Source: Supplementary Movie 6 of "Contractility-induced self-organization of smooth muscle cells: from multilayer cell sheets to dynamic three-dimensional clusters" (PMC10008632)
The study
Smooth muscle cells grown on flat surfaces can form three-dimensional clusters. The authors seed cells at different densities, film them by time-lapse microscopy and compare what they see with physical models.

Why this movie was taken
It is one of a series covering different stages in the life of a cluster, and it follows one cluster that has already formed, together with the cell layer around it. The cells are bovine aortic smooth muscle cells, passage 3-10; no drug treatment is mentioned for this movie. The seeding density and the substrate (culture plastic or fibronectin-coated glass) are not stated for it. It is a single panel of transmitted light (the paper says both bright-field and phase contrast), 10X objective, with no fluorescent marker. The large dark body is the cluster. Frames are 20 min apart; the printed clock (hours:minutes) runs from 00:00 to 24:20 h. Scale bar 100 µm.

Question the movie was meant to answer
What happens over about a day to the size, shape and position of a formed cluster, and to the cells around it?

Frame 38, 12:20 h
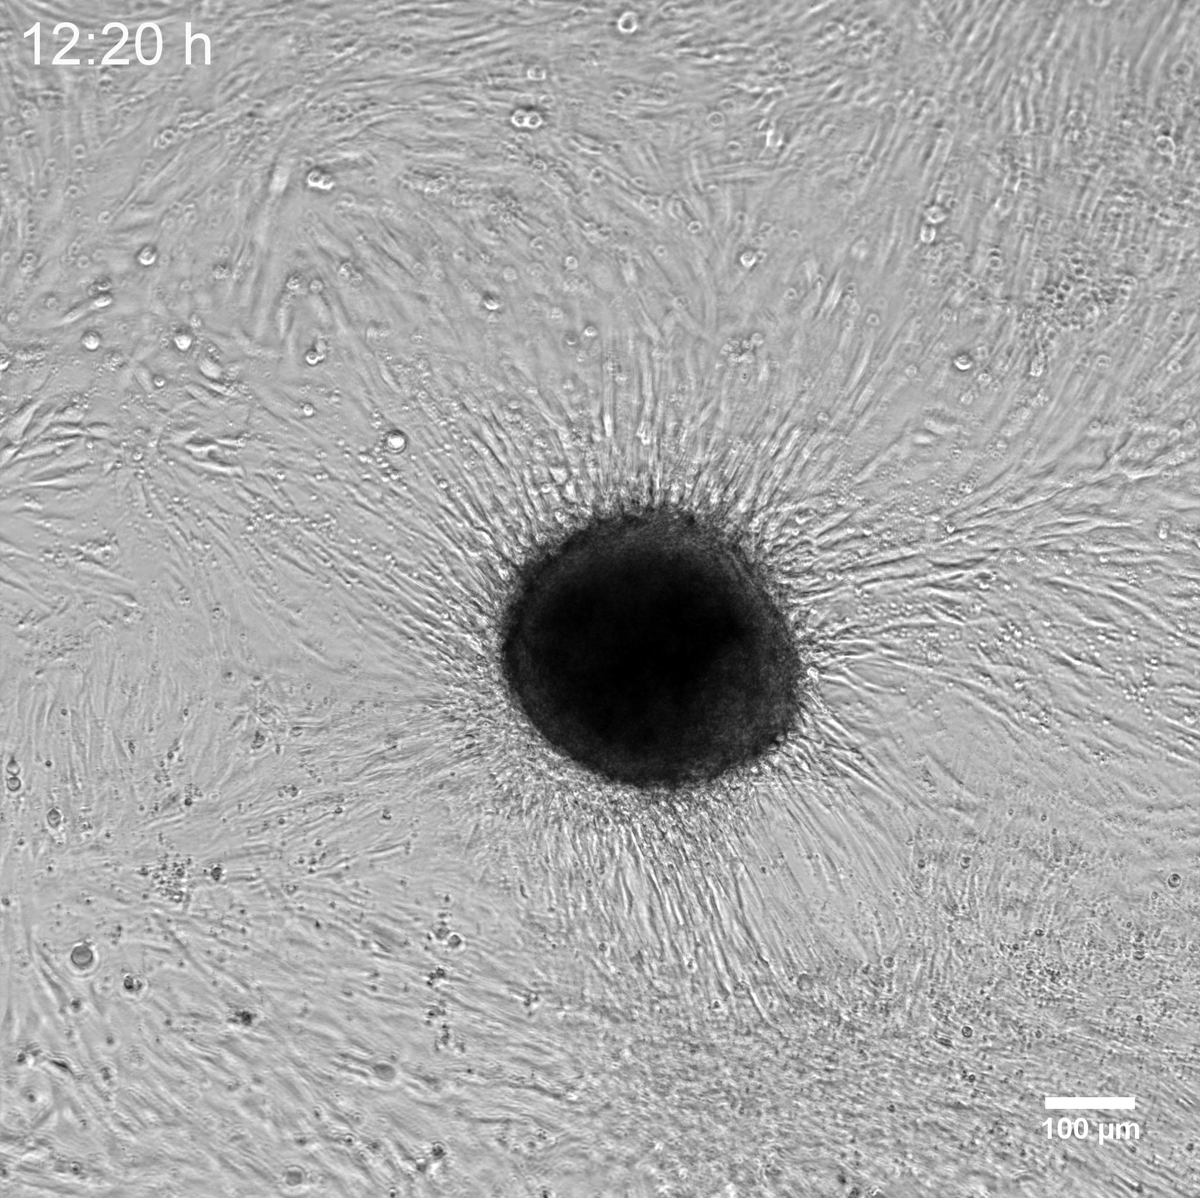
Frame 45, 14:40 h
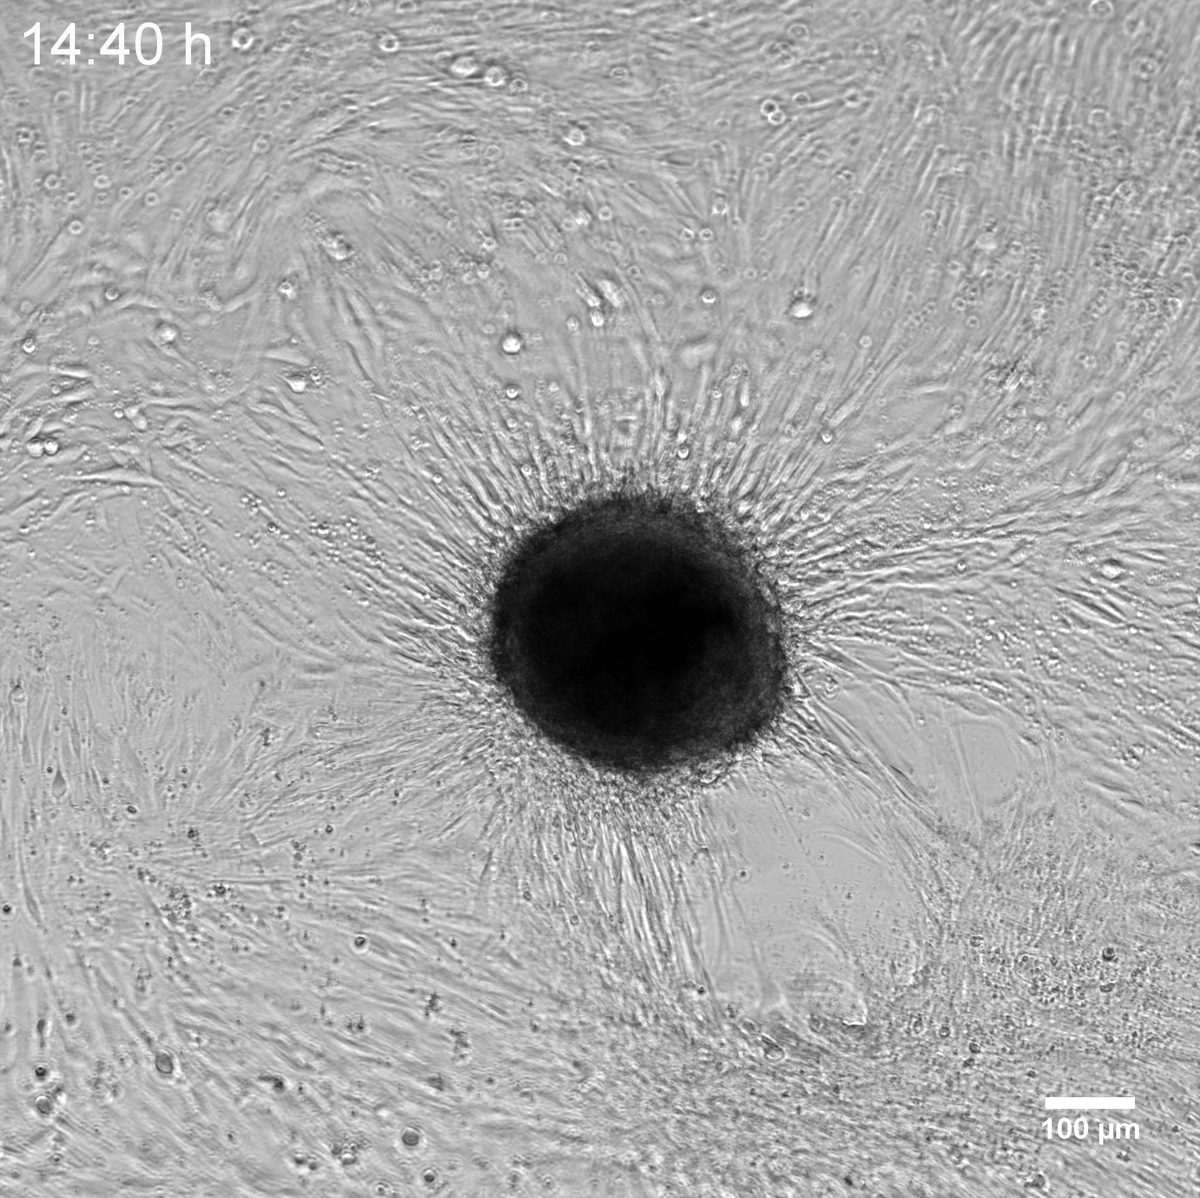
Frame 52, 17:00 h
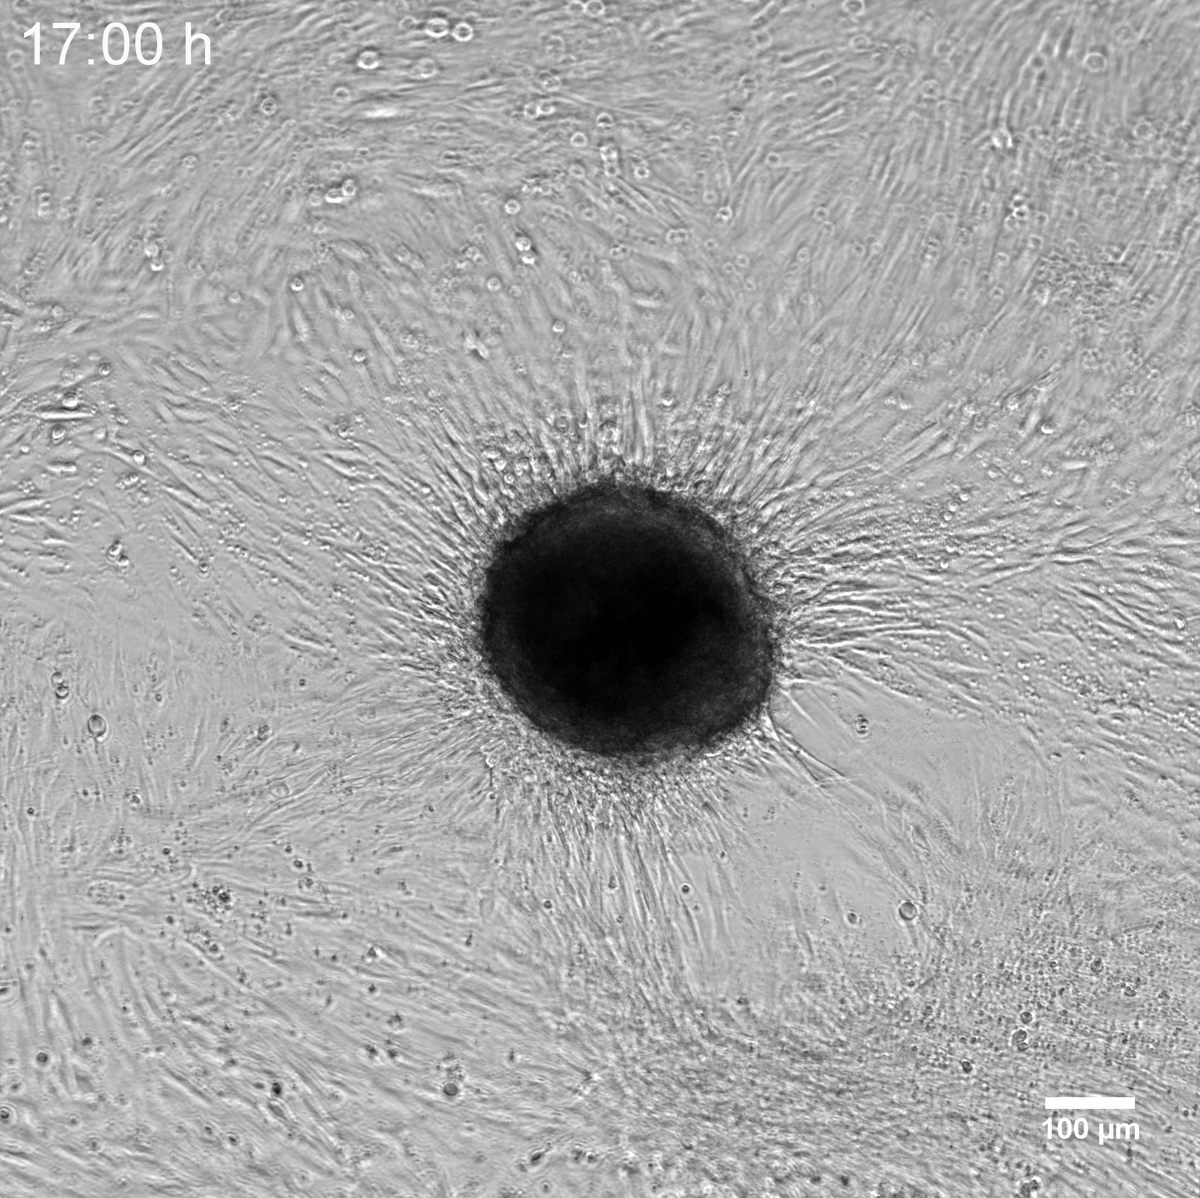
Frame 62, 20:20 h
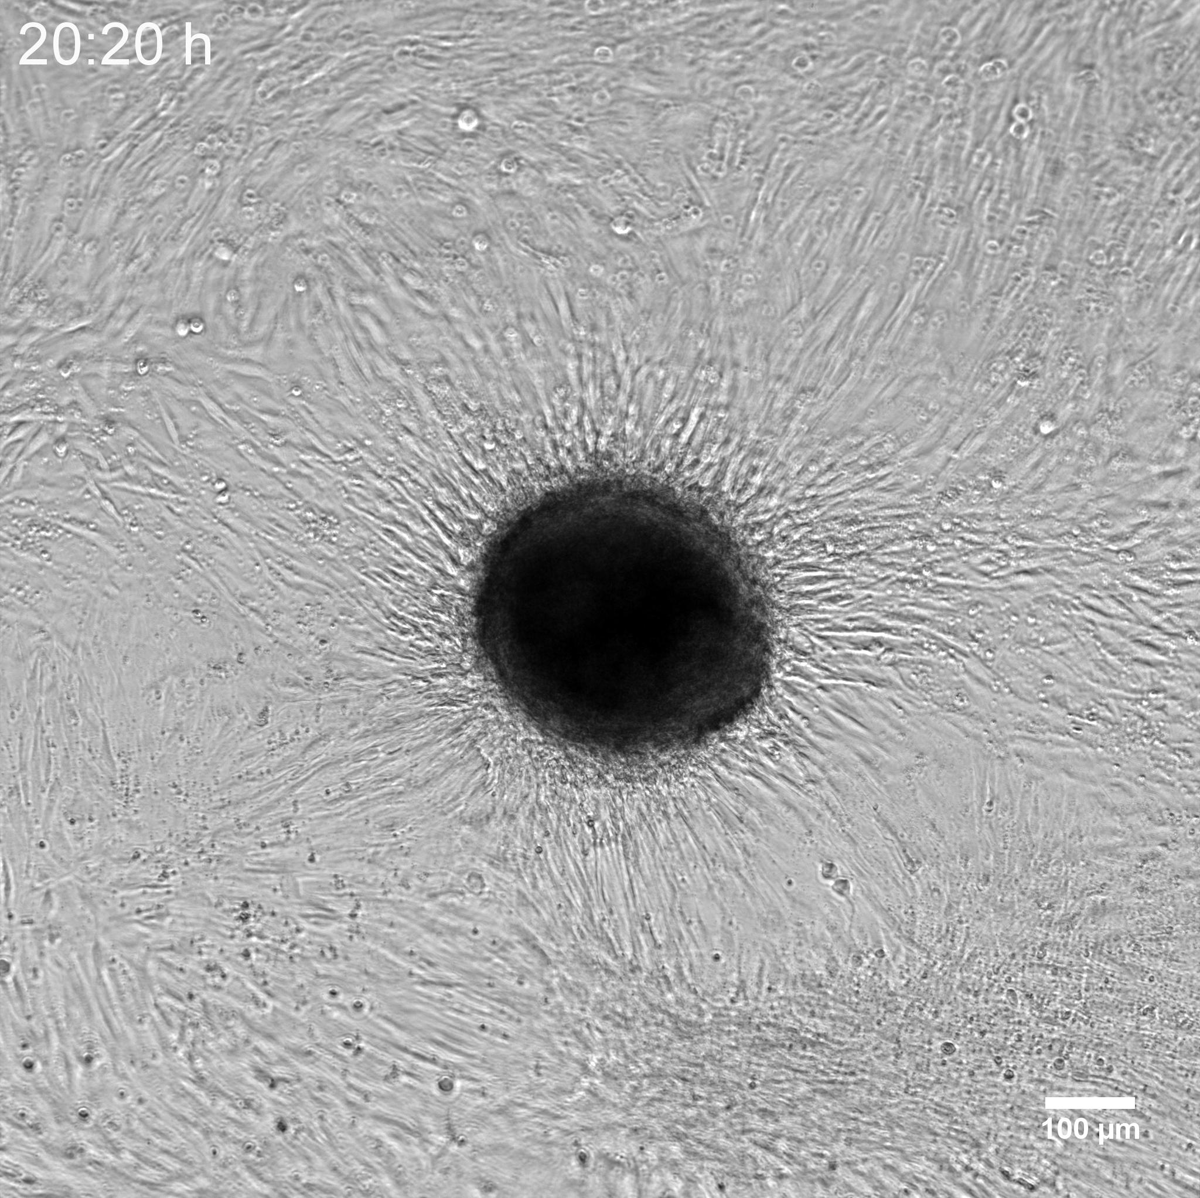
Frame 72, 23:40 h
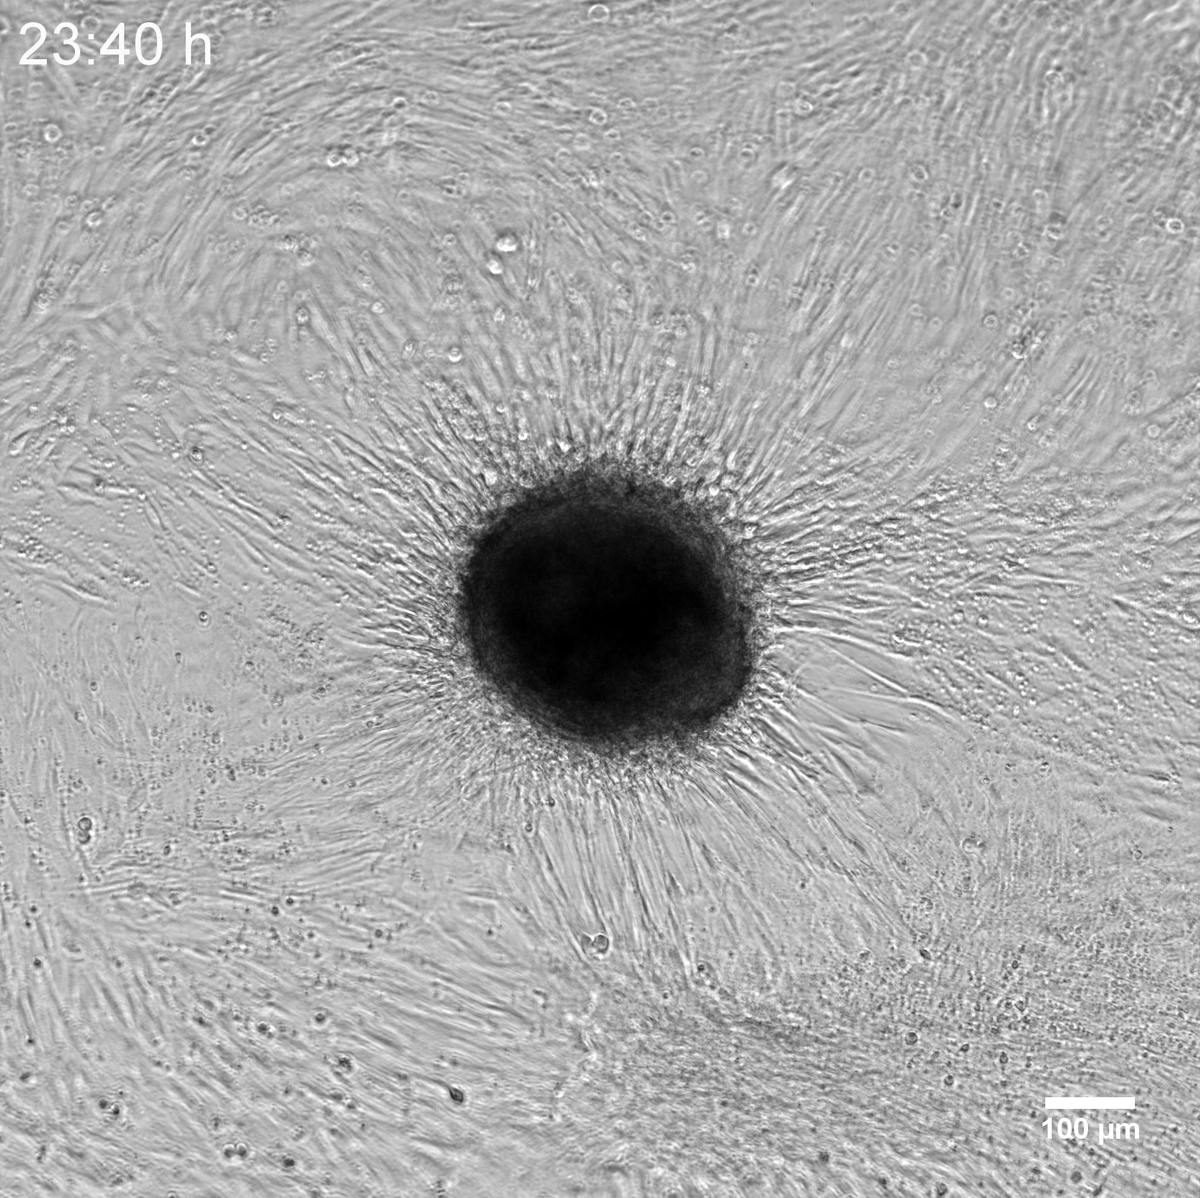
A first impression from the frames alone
The cluster moves away from the flank before either tear is open, so movement may load the layer to failure rather than only follow its release. Seen: the cluster turns away from the open flank around 11:00, as strands there begin to thin, well before most are lost by 14:00. Before the second tear it speeds up to about 6 µm/h at 21:40-22:20, while clear space next to it is plain only from about 23:20. It then moves faster as each gap opens (about 15 µm/h and 9-12 µm/h). Inference: this looks like stick-slip with feedback. The opposite side pulls, the cluster overloads the strands on the open flank, they fail, and the lost resistance lets it move faster. The long, straight strands on the open flank would then act as restraining tethers, not as the cells driving the movement. Basis for caution: the first thinning and the first turn nearly coincide, and only two events occur in one cluster.

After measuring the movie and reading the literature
Cluster creeps before its anchoring cells tear away
A ball of muscle cells drifted away from one side before an open gap appeared there, in both of two tears seen in one ball, but before the first tear the cell layer was already being drawn apart while the ball had not yet begun to retreat, so in that case the drift did not start the failure.

Two tests that the causal claim needs, force measurement and strand cutting, cannot be run on this movie, and the timing test that can be run went against the claim for tear 1.

The cluster is held by radial, elongated cells. On its lower-right flank these thin and tear at about 13:40, the bare patch refills over some hours, and a second gap opens farther right at about 23:40. The first reader asked whether the cluster's movement comes first and overloads those cells.

The kinetics are real. Tracked in every frame against the camera and against distant layer cells, the cluster moves slightly toward the flank or stands still until about 10:40. It turns at 11:00-11:20, creeps away at 4-7 µm/h by 12:20-13:20, peaks near 15 µm/h at 14:20-14:40 as the flank opens, and slows although the gap is still open. Both edges move together. The second acceleration starts about 21:40, also before a plain gap. So motion before an open gap holds in 2 of 2 events, in one cluster.

But an open gap is not the start of failure. Before tear 1, strands are sparse by 10:00-10:40, texture falls before the turn, and the layer is drawing apart from about 07:00, inner cells inward and outer cells outward, while the cluster is not retreating. Of 12 sectors, the two covering the torn flank separate most. The finding's own refutation condition is therefore met for tear 1. Tear 2 shows no such early separation and still fits the reader's order, but the movie ends before it finishes. Feedback between creep and strand loss is plausible in both; it is inferred.

Creep followed by fast slip recurs in 3 of 5 other movies opened, perhaps two independent cultures. Strands thin during the creep, so none shows motion leading. In Movie 9 the near flank moves inward throughout and the outer layer recoils only after creep begins, leaving the order open.

The source paper supplies the mechanism: imbalance of contraction displaces clusters, trailing cells stretch, and cells tear off when contraction beats adhesion. Fig. S5 even plots bursts of speed in a rounding cluster. What it lacks is the timing. Fig. S6, which appears to use three frames of this movie, reports minimal change in position, yet the cluster moves about 75 µm after 11:00. This is a modest detail of a known mechanism: one cluster shown as stable still moved in two steps.

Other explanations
(1) The first reader's version, cluster movement initiates overload (about 18%). FOR: creep precedes the open gap in 2 of 2 events; no earlier flank change detected before tear 2; in Movie 9 outer-layer recoil follows the start of creep. AGAINST: in tear 1 the layer separates and thins while the cluster is static or moving slightly toward that flank, which meets the finding's own refutation condition.
(2) Flank failure only, motion a passive consequence (about 12%). FOR: peak speed coincides with the opening; undetected loss of single strands could precede all creep. AGAINST: creep of 4-7 µm/h before substantial clear area.
(3) Stage drift, focus or outline artefact (about 3%). AGAINST: speed relative to layer agrees, both edges move, other sectors keep their texture. No reliable substrate mark was found and layer flow is uneven, so I put the uncertainty at about 2-3 µm/h; the exact frame of the turn is therefore uncertain.
(4) NW cells actively hauling (not exclusive). The near-NW layer hardly moves radially (-0.2±0.7 µm/h, frames 42-49) as the cluster nears it; active shortening and going slack cannot be told apart.

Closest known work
PMC10008632 (source, opened) is the nearest: same mechanism, and Fig. S5 already plots bursts of cluster speed; left over are the timing of motion against flank separation and tearing, and that it happens in a cluster shown as stable. PMC11285874 (opened): cell aggregates on micropatterns with cyclic protrusion, retraction and detachment at the edge feeding inward flow; same theme of edge detachment, but the aggregate sits centred on a pattern and no net step after tether loss was seen in the passages read. PMC10881163 (search abstract only, not opened): abrupt trailing-edge retraction in fibroblasts, a single-cell analogue. PMC6294892 (from memory) is not in the open collection, untested. Four searches found no report of creep before tether failure in smooth muscle clusters; that is a limited search.

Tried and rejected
First tracking script returned nothing and was rerun. Substrate-fixed marks for drift removal: candidates unstable or optical, so camera-frame and layer-median references were used. Coarse clear-area threshold missed early thinning; sector texture added. Whole-movie cross-correlation was uninformative for separation (|r| at most 0.56). Went against my reading: no early separation before tear 2; some separation also in the E sector (4-9 µm/h in frames 18-31), and brief separation in W, NW, N and NE sectors at times; Movie 9 order unresolved; layer flow uneven between sides. Movie 4 centroid spoiled by outline change and Movie 7 frame 1 by segmentation. Needed but impossible here: traction data, strand cutting, more clusters.

